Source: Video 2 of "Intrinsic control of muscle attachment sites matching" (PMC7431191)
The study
Each Drosophila larval body wall muscle is a single multinucleated fibre with its own shape and attachment sites. The authors delete enhancers of collier (col), a transcription factor gene expressed in the lineage of one muscle per abdominal segment, the dorsal muscle DA3, and examine muscle shape, attachment and larval crawling.

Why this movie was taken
It follows DA3 in living col ΔL1.3 mutant embryos, which lack the 1.3 kb core of the late col muscle enhancer; a companion movie shows wild type. Green: L-CRM-moeGFP, marking the developing DA3 muscle. Red: stripe-Gal4; UAS-mCD8RFP, marking tendon cells along the borders between segments. Single panel, several neighbouring segments, embryo mounted on its side. Confocal z-stack projections, 25x water lens, one stack every 120 to 160 s, starting at stage 12 (time 0). The caption says 4 h; the printed clock (h:min:s) runs to 04:32:25. A scale bar is drawn, length not stated.

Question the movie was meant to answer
How does the DA3 muscle precursor extend, and where and when does it contact tendon cells and neighbouring muscles, in this mutant?

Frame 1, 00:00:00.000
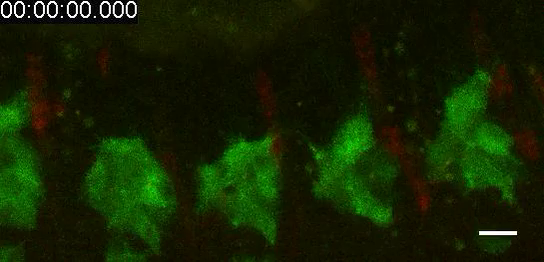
Each abdominal hemisegment builds its DA3 muscle from a founder cell that fuses with neighbouring myoblasts. The resulting syncytium normally extends actin-rich processes, selects tendon cells at the segment borders and anchors there as a single oblique fibre. Col helps give this muscle its identity: in wild type, early col expression specifies the lineage, and the late enhancer sustains it in the founder and growing fibre. Deleting the enhancer's core therefore tests whether a DA3 precursor that starts its programme but probably cannot maintain Col still finds the correct attachment sites. L-CRM-moeGFP, an actin-binding reporter, reveals the cell's outline and protrusions even when its identity may be changing.

At stage 12 the lineage is clearly present in the mutant, with a compact, lobed mass in each segment and no fibre shape yet. The lobes probably include several closely packed or fusing cells, since membranes between them are not resolved. Short spikes fringe these masses, and a thin process from one points obliquely toward the tendon cells across the gap, suggesting early exploration. Tendon cells already form broken rows at the borders. One precursor's corner abuts such a cell, but overlap in a projection does not prove contact, still less attachment.

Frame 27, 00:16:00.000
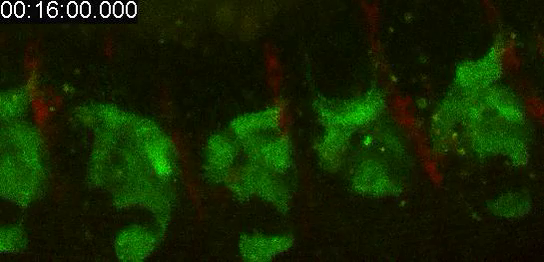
The precursors have moved from spiky, all-round probing to sending out processes from particular corners, so losing the enhancer core does not block the start of extension. The fourth precursor's fine process did not cross the gap to the tendon cells, as I first suggested. It shortened and re-formed, and a faint filament now rises steeply from that corner, while the opposite corner sends another along the tendon row. The actin-rich margin between them has become broad and concave, probably a sheet pulled between two growing tips. In the second precursor, a short projection has grown into a tapered arm toward the neighbouring segment.

The third precursor's corner stays beside its tendon cell throughout, making real contact more likely, though attachment is unproven. A bright punctum persists inside the fourth precursor. It could be an actin focus at a myoblast fusion site, but engulfed debris is possible. The separate lower bodies come into view largely because the tissue shifted; they may belong to other lineages expressing the reporter.

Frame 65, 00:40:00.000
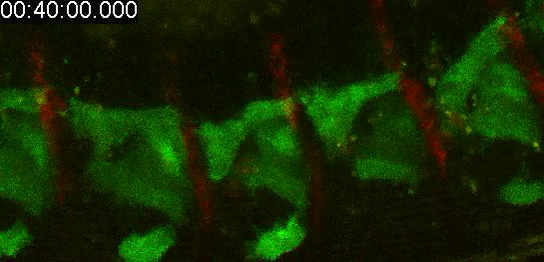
The DA3 precursors are turning from lobed masses into bipolar cells, so without the enhancer core they can still polarise and reach toward segment borders. In the fourth segment, one process thickens into a tapered arm that meets the tendon row by about 32 min and stays there, while the steep filament at its opposite corner is lost by 24 min. Stabilisation of the tip that reaches tendon cells, with withdrawal elsewhere, probably explains this. The opposite end spreads into a wedge nearing the other border. The third keeps its tendon-side contact as its far end advances, and the fifth narrows into an oblique strut.

Dark clefts now separate these upper bands from dimmer bodies, suggesting that the original masses held distinct muscle lineages sorting apart, although reporter dilution or depth could contribute to the dimness. The fourth precursor's punctum, which I called persistent, vanished by 18:40; that suits a short-lived fusion focus better than debris, but fusion itself is not visible.

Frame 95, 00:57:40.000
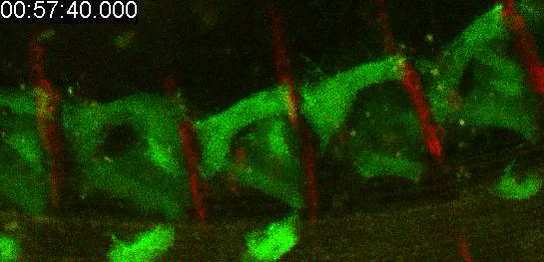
The DA3 precursors are consolidating into spans between neighbouring tendon rows, probably as contractile and adhesive tension straightens the cell between its held ends. The third shows this best: the notch that separated its tendon-side arm from its lobed far end fills in by about 50 min, leaving a smooth arch whose far tip now abuts the other border. In the third and fourth, the ends that found tendon cells first stay put, supporting stable adhesion there, though not yet a mature junction.

Their opposite ends remain undecided. The fourth still forms a broad wedge along the border, with fine filaments at its upper corner and a tapering lower corner, so "bipolar" overstated its maturity. That end could still settle at either level, which matters because attachment level is part of muscle identity. The fourth arm's dimming at 56:00 reverses by the next stack and is probably a focus effect, not retraction. The second precursor lags, still a dim arch joined to the lower mass.

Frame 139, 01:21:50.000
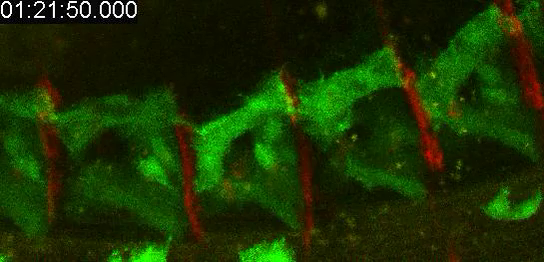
The DA3 precursors now thicken more than they lengthen, and their two ends behave differently. The posterior ends, which found tendon cells first, spread into a broad contact along the row, as they also do in the wild-type companion. The anterior ends are where this mutant departs. The third keeps a foot spread down its anterior row from a dorsal to a more ventral level, and neither limit clearly moves. Wild-type anterior ends sit mainly at the ventral level, below the neighbour's posterior end, with at most a thin link above. Weakened site choice without sustained Col would fit. The third's convex upper edge straightens by about 01:17, as if tension were rising between held ends.

The fourth's arm widens markedly, probably through continued myoblast fusion, though flattening could contribute; its wedge still carries filaments at the upper corner. The lagging second becomes a straighter band reaching both borders, so its delay was at least partly timing. At 01:14 to 01:17 a small bright cell beneath the third stretches up to its underside. Below the fourth, a dimmer cell tapers into an oblique strut, supporting a separate muscle lineage with its own targets.

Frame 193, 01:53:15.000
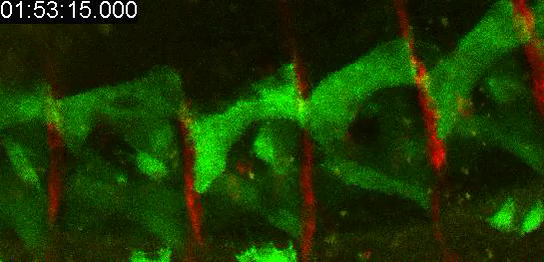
The DA3 precursors now diverge at their anterior ends, probably because each contact is stabilised or withdrawn locally. The fourth resolves: the filaments at its wedge's upper corner disappear, its ragged lower edge smooths by about 01:36, and it becomes a clean arch. Its anterior end meets the tendon row opposite the third's posterior end, so the two probably share tendon cells. In the wild-type companion the anterior end lies ventral to that level. The fourth is therefore taking a straighter, more dorsal course, as expected if it is shifting toward its dorsal neighbour DA2, which is what DA3 becomes in col mutants (PMC5466778).

The third does not resolve. Its anterior foot thickens and tapers to a point at the ventral level, where DA3 normally attaches, yet the same end still touches the row dorsally. Its posterior end spans two levels as well, with reporter concentrated at the lower one from about 01:31, perhaps marking actin-rich adhesion, and a thinner flap reaching the upper one. Wild-type posterior ends cover a similar length of row, so that span is not itself a failure of choice.

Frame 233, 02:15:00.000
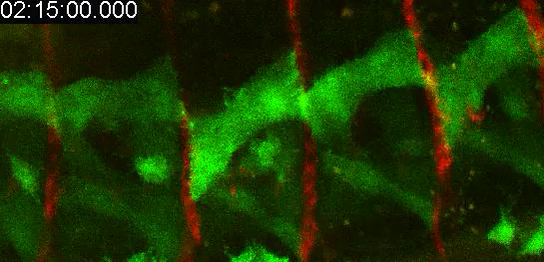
The third DA3 precursor completes a broad posterior contact while its anterior end stays undecided. The thin flap reaching the upper level of the posterior row fills in between about 02:00 and 02:08, and the concave edge beside it straightens into a broad wedge, still fringed with fine filaments, so that edge was advancing rather than a sheet held between fixed points. A tall posterior contact of this kind also forms in wild type. The anterior foot stays on its tendon cells along a continuous stretch from dorsal to ventral level. That end, not the posterior one, is where failure to choose without sustained Col remains plausible.

Meanwhile, the bright cell beneath this precursor again stretches up to its underside by 01:55:40. The bridge looks continuous by 02:00:30, then thins and parts by about 02:13, leaving a compact cell behind. The cell survives, and a similar reach occurred at 01:14 to 01:17, so transient muscle-to-cell contact is likelier than addition of myoblast material; projection overlap cannot be excluded. The fourth holds its arch, so contacts there probably are stable, while a gap within the second fills in.

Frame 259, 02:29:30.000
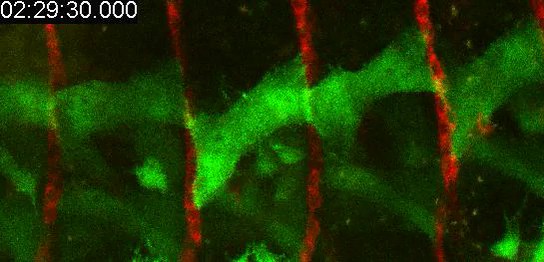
The third DA3 precursor begins to divide its anterior contact into two. The ventral foot keeps its tip on the tendon cells and stays rich in reporter, while the dorsal part of the same end becomes a dimmer flap that still reaches the row beside the second precursor's posterior end. Actin may therefore favour the ventral site, the normal DA3 one. Along the free edge between flap and body, filaments re-form but capture no new site: protrusion continues without net advance. At its posterior end, a sharp reporter-rich line persists where it meets the fourth precursor at the tendon row, consistent with strengthening adhesion there.

The fourth is less settled than my "clean arch" implied. From about 02:22 its upper edge becomes lumpy, then dented, and its lower shoulder spreads beneath the shared contact, suggesting remodelling between held ends.

The bright cell beneath the third spreads toward the tendon row, then thins into smaller pieces without rejoining the muscle, which further favours a transient contact. Changing focus may exaggerate the break-up.

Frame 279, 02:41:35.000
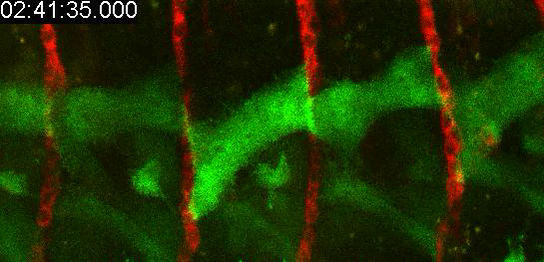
The third DA3 precursor is straightening into a smoother muscle while keeping a doubtful anterior attachment, so body shape and attachment choice seem to mature separately. Its stepped upper edge evens out between about 02:31 and 02:36, and its lower edge becomes a clean arch. Tension between held ends, with spreading cytoplasm, probably drives this. Fine filaments still come and go along the free edge, but few remain by 02:41. At the posterior end shared with the fourth precursor, the reporter-rich contact persists and the corner reaching higher along the tendon row becomes fuller. The anterior foot keeps its tip on tendon cells and moves ventrally as its row lengthens, while the dorsal flap dims further relative to it. That flap has not let go, as expected if site choice is weakened without sustained Col.

The fourth's dented upper edge partly smooths. Its posterior end still fans along the tendon row, which wild-type posterior ends do too.

The bright fragments beneath the third now look like one branched, shape-changing cell, so I probably overread the break-up. It could be an unfused myoblast or another cell type; it does not visibly join the muscle.

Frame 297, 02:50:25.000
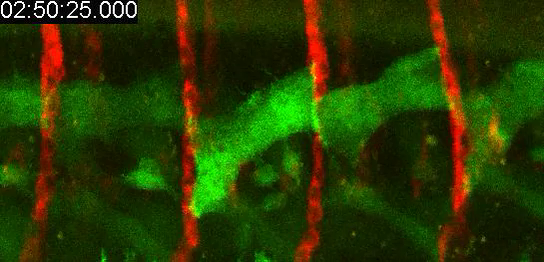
The DA3 precursors hold their tendon contacts but keep remodelling the edges between them, so firm anchorage has not yet ended exploration. In the third, the anterior foot keeps its tip and broadens, while the dimmer flap still reaches the dorsal level. Fine filaments re-form along its free upper edge by 02:50, so the thinning I noted was temporary. They capture no new site. The fifth precursor now shows the same fork more clearly: its anterior end keeps a bright ventral tip and a dim dorsal contact, and the stretch between them pulls clear of the tendon row. Two muscles thus combine the DA3 site with a more dorsal one, as in a partial shift toward DA2; bifid anterior attachments also occur with partial DA2-DA3 transformation in other mutants (PMC4954755).

The fourth's upper posterior corner draws out to a point on the tendon row as its lower corner stays put, with a thinner sheet between. Its length matches wild-type posterior contacts, so it is not a split end in this sense.

Beneath the third, the branched cell curls into a loop, then becomes several rounded bodies. The tendon-marker patches appearing around it arrive in a single stack across all segments, so they probably reflect changed imaging depth.

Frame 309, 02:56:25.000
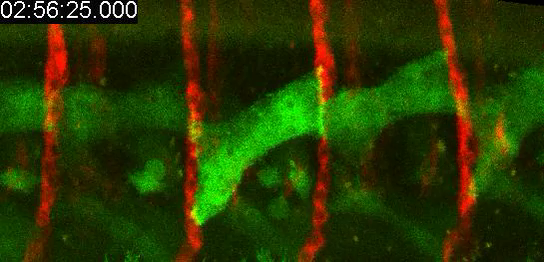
The third DA3 precursor quietens its free upper edge while keeping every tendon contact. The fine filaments along that edge shrink to short bristles at 02:52 and are almost gone by 02:54, leaving a smoother slope. Local actin protrusion has probably subsided, though the filaments have returned after earlier lulls. Reporter along the border shared with the fourth now forms a nearly unbroken line up to the high corner, consistent with adhesion spreading along the tendon cells, although projection overlap could contribute. The opposite end stays split, with the dim flap above and the lower foot's tip in place, so less exploration has not brought a choice of site. The fourth also keeps both far corners.

Beneath the second precursor, a pointed cell rounds up by 02:54 and becomes bilobed by 02:56. Similar reporter-positive cells lie at this level in neighbouring segments, which weakens my macrophage suggestion and favours a segmentally repeated cell type, perhaps unfused lineage cells.

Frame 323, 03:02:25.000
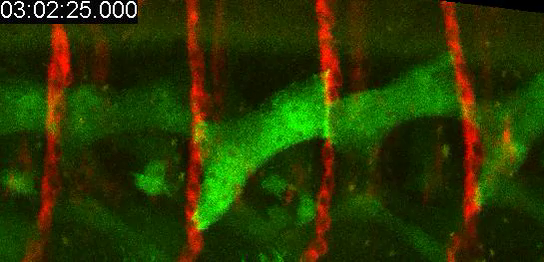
The third DA3 precursor resumes probing along its free upper edge while keeping its tendon contacts, so the quiet at 02:54 was another lull rather than an end to exploration. Small actin-rich bumps return by 02:58. By 03:00 they enclose a small dark notch, which has filled by 03:02, suggesting that short protrusions spread and merge into the sheet. The dim flap toward the upper tendon level also looks fuller, so cytoplasm is probably still spreading into it, though added depth in the projection could contribute. The lower foot's tip and the reporter-rich border with the fourth precursor hold. Two-level attachment is thus being maintained, not pruned. The fourth keeps both far corners, with its upper edge somewhat smoother.

The cell beneath the third gains a bright curved rim facing the tendon row at 02:58, rounds up by 03:00, then shifts down along the row. The bilobed cell beneath the second becomes pointed again. Such quick shape changes suggest motile cells, leaving both unfused myoblasts and macrophages possible.

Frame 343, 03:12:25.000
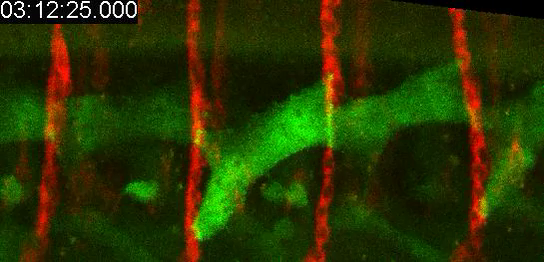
The third DA3 precursor separates its two anterior attachments. Its lower limb comes off the tendon row between them but keeps its tip anchored, so a thin dark slit present at 03:02 becomes a clear gap by 03:12, and the limb narrows into a column. The tendon row itself is a likely contributor. It lengthened about 1.2-fold between 01:51 and 02:44 and is still lengthening, which draws the ventral tip away from the dorsal contact. Lateral epidermal cells are known to elongate during dorsal closure at this age (PMC9148979), and tension along the muscle could then peel the weaker stretch between two held points. The flap's free edge sinks, but its tendon contact keeps about half the reporter level of the ventral tip, so this is a fork rather than loss of the dorsal link. A tendon-marker-positive strand lies in the bridge from 03:08; it may be tendon membrane drawn out by the muscle, though overlap is possible.

The reporter-rich border with the fourth precursor holds.

Beneath the third, one small cell elongates along the tendon row until about 03:08, then shortens and rounds up beside its neighbour. It never visibly joins the muscle, so motile, unfused cells remain likely.

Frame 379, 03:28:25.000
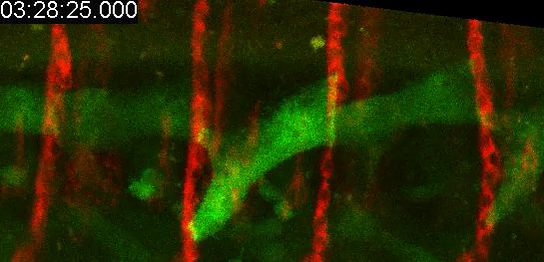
The third DA3 precursor is committing most of its mass to the ventral tendon contact, while its dorsal link thins without letting go. Its lower limb narrows into a smooth oblique column, with reporter and tendon marker still overlapping at the anchored tip. The gap beside the tendon row is now occupied by a dark-centred body outlined by tendon marker, probably a tendon cell bulging inward between the two contacts. Above it, the flap fades to a faint bridge, but its spot on the tendon row still carries about half the tip's signal. Fine filaments return on the free edge at 03:14 to 03:16, then largely disappear by 03:20, so renewed probing captures no site.

The fourth keeps its broad posterior end. It and the second have been dimming since about 02:00, by roughly a quarter and a half respectively by 03:20, while the third held steady until then. Bleaching or depth would not easily spare one muscle, so falling reporter expression is likely, as expected where Col no longer sustains the late enhancer. After 03:20 all three dim.

New tendon-marker strands across the third have counterparts in neighbouring segments, weakening my idea that such strands are membrane drawn out by the muscle. The cell beneath the second extends spikes at 03:16, then rounds up, still separate.

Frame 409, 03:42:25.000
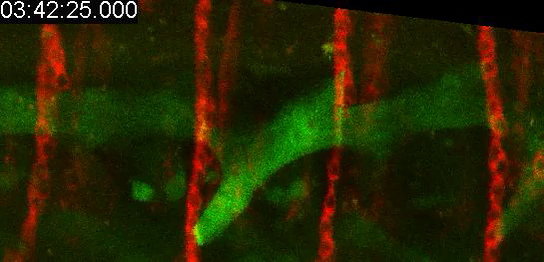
The third DA3 precursor goes on resolving into one oblique fibre, slowly and without letting go of its dorsal link. Its lower limb evens into a straighter column whose reporter-rich tip stays on the tendon row, while the bridge above fades further: its tendon contact falls from about half to about a third of the tip's signal. Because this is relative to the tip, general dimming does not explain it. Rising tension along the main anchors probably keeps shaping the body as the side link loses cytoplasm. Neither free edge shows lasting filaments, so exploration is largely over here.

The fourth remains a band whose anterior end faces the third's posterior end across the tendon row, and its posterior end keeps a broad contact. It shows no sign of a ventral anterior attachment. Without sustained Col, neighbouring segments thus reach different outcomes: an oblique muscle with a weakening second site, and a straight one resembling DA2.

Beneath the second, the bilobed body parts into two rounded bodies by 03:42, the dimmer one moving toward the tendon row. I treated this as one cell; two motile neighbours now look likelier, although division is possible. Neither joins the muscle.

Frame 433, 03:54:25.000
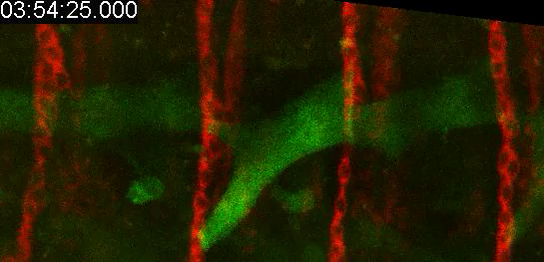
The fourth DA3 precursor keeps its straight course while its reporter drains away fastest near its posterior end. Signal increasingly stops short of that tendon row, leaving a dimmer zone by about 03:50, while faint extensions still overlap tendon cells at the upper and lower limits of the contact. Cytoplasm drawn back into the body could produce this, but the whole muscle is now only about half as bright as the third, so fading reporter accounts for much of it. Neither corner visibly lets go.

The third mostly holds its shape: its oblique column stays smooth and anchored at its ventral tip, and the weak dorsal bridge persists above the tendon-marker-outlined gap. Even with most of its mass committed below, this muscle has not fully removed the second link.

Beneath the second precursor, the two rounded bodies join again by 03:44 and stay clustered, still showing a bright and a dim lobe at 03:54. Their separation was therefore temporary, which fits motile, adherent cells better than division.

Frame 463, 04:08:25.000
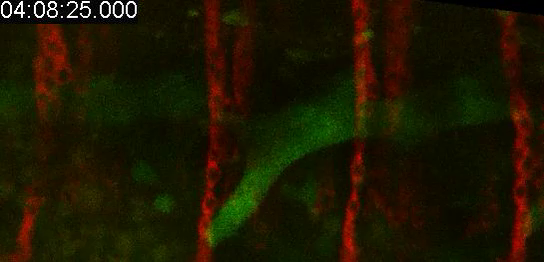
The DA3 muscles are now mainly holding their courses, and neighbouring segments show different outcomes. The third stays a smooth oblique fibre with its ventral tip on its tendon cells, while its dorsal bridge fades almost out of view by 04:08; dimming prevents me from calling it detached. The fifth is oblique too, with its visible anterior tip low on its row. By contrast, the second and fourth remain broad bands running nearly along the body axis, each meeting the next muscle end to end across the tendon row. That is the course of the more dorsal DA2, which DA3 adopts in col mutants (PMC5466778), so these two probably made the shift more fully.

The third is also about twice as bright as either band, whereas wild-type neighbours stay nearly equal in brightness. A col late-enhancer reporter needs direct Col binding in DA3 (PMC4512700), so perhaps the third retained enough Col to take a DA3-like course. The reporter protein is stable, however, and depth could contribute, so this does not measure Col.

Beneath the second, the clustered bodies stretch apart, joined by a narrow neck at 04:02 to 04:04, then separate by 04:08. This repeated parting fits motile, adherent cells.

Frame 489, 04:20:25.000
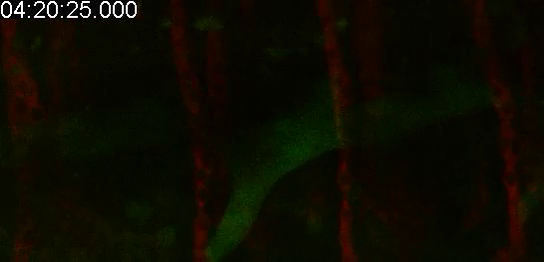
The DA3 muscles keep their arrangement, with no visible extension, contact or release. Between 04:14 and 04:16 everything in view, muscles and tendon rows alike, turns together by several degrees in one stack. That is a rigid rotation of the whole image, from embryo rolling or realignment of the stacks, so it says nothing about how firmly the muscles are attached. After it, the third keeps its smooth oblique course with its ventral tip on its tendon row, and reporter still overlaps tendon marker along the border it shares with the fourth.

The fourth stays a band along the body axis, and its far upper region shows again at 04:16, so the fading I noted there was probably focus or depth rather than withdrawal. The third's dorsal bridge is no longer detectable, but both markers dim together, so detachment cannot be claimed. The segments' different courses persist, consistent with variable muscle identity without sustained Col. The two bodies beneath the second remain separate.

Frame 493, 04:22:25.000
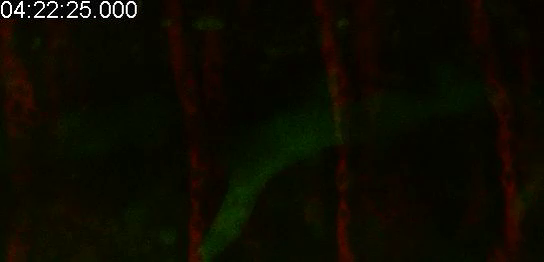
The DA3 muscles do not visibly change in this two-minute step. The whole field shifts slightly and rigidly, tendon rows and muscles together, so the small displacement of the third's body shows neither contraction nor stretch. Its ventral tip is still on its row, its posterior end still overlaps tendon marker along the border shared with the fourth, and its course is as oblique as before. Without muscle twitches in view, the fibres are probably still at the stage of building attachments rather than using them, though one stack every two minutes would miss brief contractions.

The third's upper side is now only a faint haze that does not clearly reach the tendon row, consistent with loss of the second link, although low signal still prevents a firm call. The fourth keeps a broad posterior end with a dim upper bulge, its normal-looking wide contact. The two bodies beneath the second stay separate.

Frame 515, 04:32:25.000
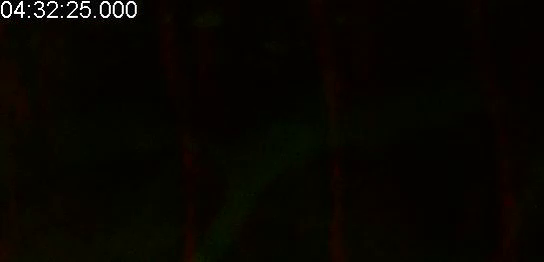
The DA3 muscles keep the courses they have already chosen, with no new extension, contact or withdrawal visible. The third still runs obliquely from the shared border to its ventral anchor, and the fourth remains a faint band along the body axis. Reporter stops slightly short of the shared tendon row by 04:32, but tendon marker fades along with it. Lost signal therefore explains this better than detachment, and the same loss trims the third's dim margins. The bodies beneath the second are indistinct from 04:26, leaving their fate unknown.

Over the whole movie, losing the enhancer core spared outgrowth and tendon contact, and posterior ends attached much as in wild type. The anterior ends varied: the third and fifth reached DA3's ventral site but also held a dorsal contact, while the second and fourth attached dorsally only. This looks like DA3 shifting partly or fully toward DA2, as happens when Col is absent (PMC5466778). The late enhancer probably sustains the Col needed to make the ventral anterior attachment reliable, though identity itself was not measured here.

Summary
A DA3 precursor grows by myoblast fusion, explores with actin-rich processes, and stabilises the ends that meet suitable tendon cells. Normally it attaches dorsally on the posterior border and ventrally on the anterior one. Without the late enhancer's core, the precursors were still present as lobed masses at stage 12 (00:00), polarised, and reached both tendon rows by about 00:30 to 01:20, so outgrowth did not need it. Posterior ends then spread along their rows as in wild type. Anterior ends diverged. By 01:53 the second and fourth were becoming straight bands, attached dorsally opposite the next muscle's posterior end. The third and fifth kept a ventral tip plus a dorsal contact on one row. As the rows lengthened, the stretch between these contacts came free, by about 02:50 in the fifth and between 03:02 and 03:12 in the third. The third's mass followed its ventral tip, giving an oblique fibre by 03:42 with a fading dorsal bridge. After about 04:08 courses held, but signal loss hides the final attachments.

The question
The movie answers this well for tendon contacts. Mutant precursors contact tendon cells at both borders within the first 80 minutes, posterior end first in the third and fourth. In the wild-type companion every followed precursor ends obliquely, its anterior end ventral to the neighbour's posterior end with at most a thin, dim link above. Here two of four muscles run straight and two are oblique with a forked anterior end (01:53, 02:50, 03:12, 03:42). This matches partial or complete change of DA3 into a DA2-like muscle, known from col mutants (PMC5466778); bifid anterior attachment is also known from partial DA2-DA3 change (PMC4954755). Broad posterior ends are not part of the defect. Where a straight band meets its row opposite the next muscle, neighbouring DA3 muscles share tendon cells. Contacts with other dorsal muscles cannot be judged because those are unlabelled. One embryo of each genotype is shown, and projection overlap does not prove attachment.

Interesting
1. Reporter brightness diverged between segments. The third was about twice the second by 01:02. From 02:00 to 03:20 the second lost about half and the fourth a quarter while the third held; wild-type muscles stayed nearly equal and brightened until about 03:10. Uneven decay of Col's self-maintenance could explain it. Confidence is high for the divergence, low for Col: the fourth matched the third at 01:17, the fifth turned oblique though dimmer, and depth matters. Test: stain Col and score it against final course in many segments.

2. The fork opened while the tendon row lengthened about 1.2-fold (01:51 to 02:44) and went on lengthening. Epidermal stretch may pull two held contacts apart and expose weak adhesion between them. Confidence is moderate for the association, low for the cause. Test: image tagged integrin or talin while blocking dorsal closure.

3. Small reporter-positive cells beneath the muscles repeatedly changed shape, clustered and parted (02:50 to 04:08), and one touched the third's underside twice (01:14, 01:55 to 02:10) without visibly joining. Similar, dimmer cells lie there in wild type, so they are not simply a product of the mutation. They could be unfused myoblasts, macrophages, or Col-expressing sensory neurons. Confidence is high that they change shape, low on identity. Test: label each type separately.

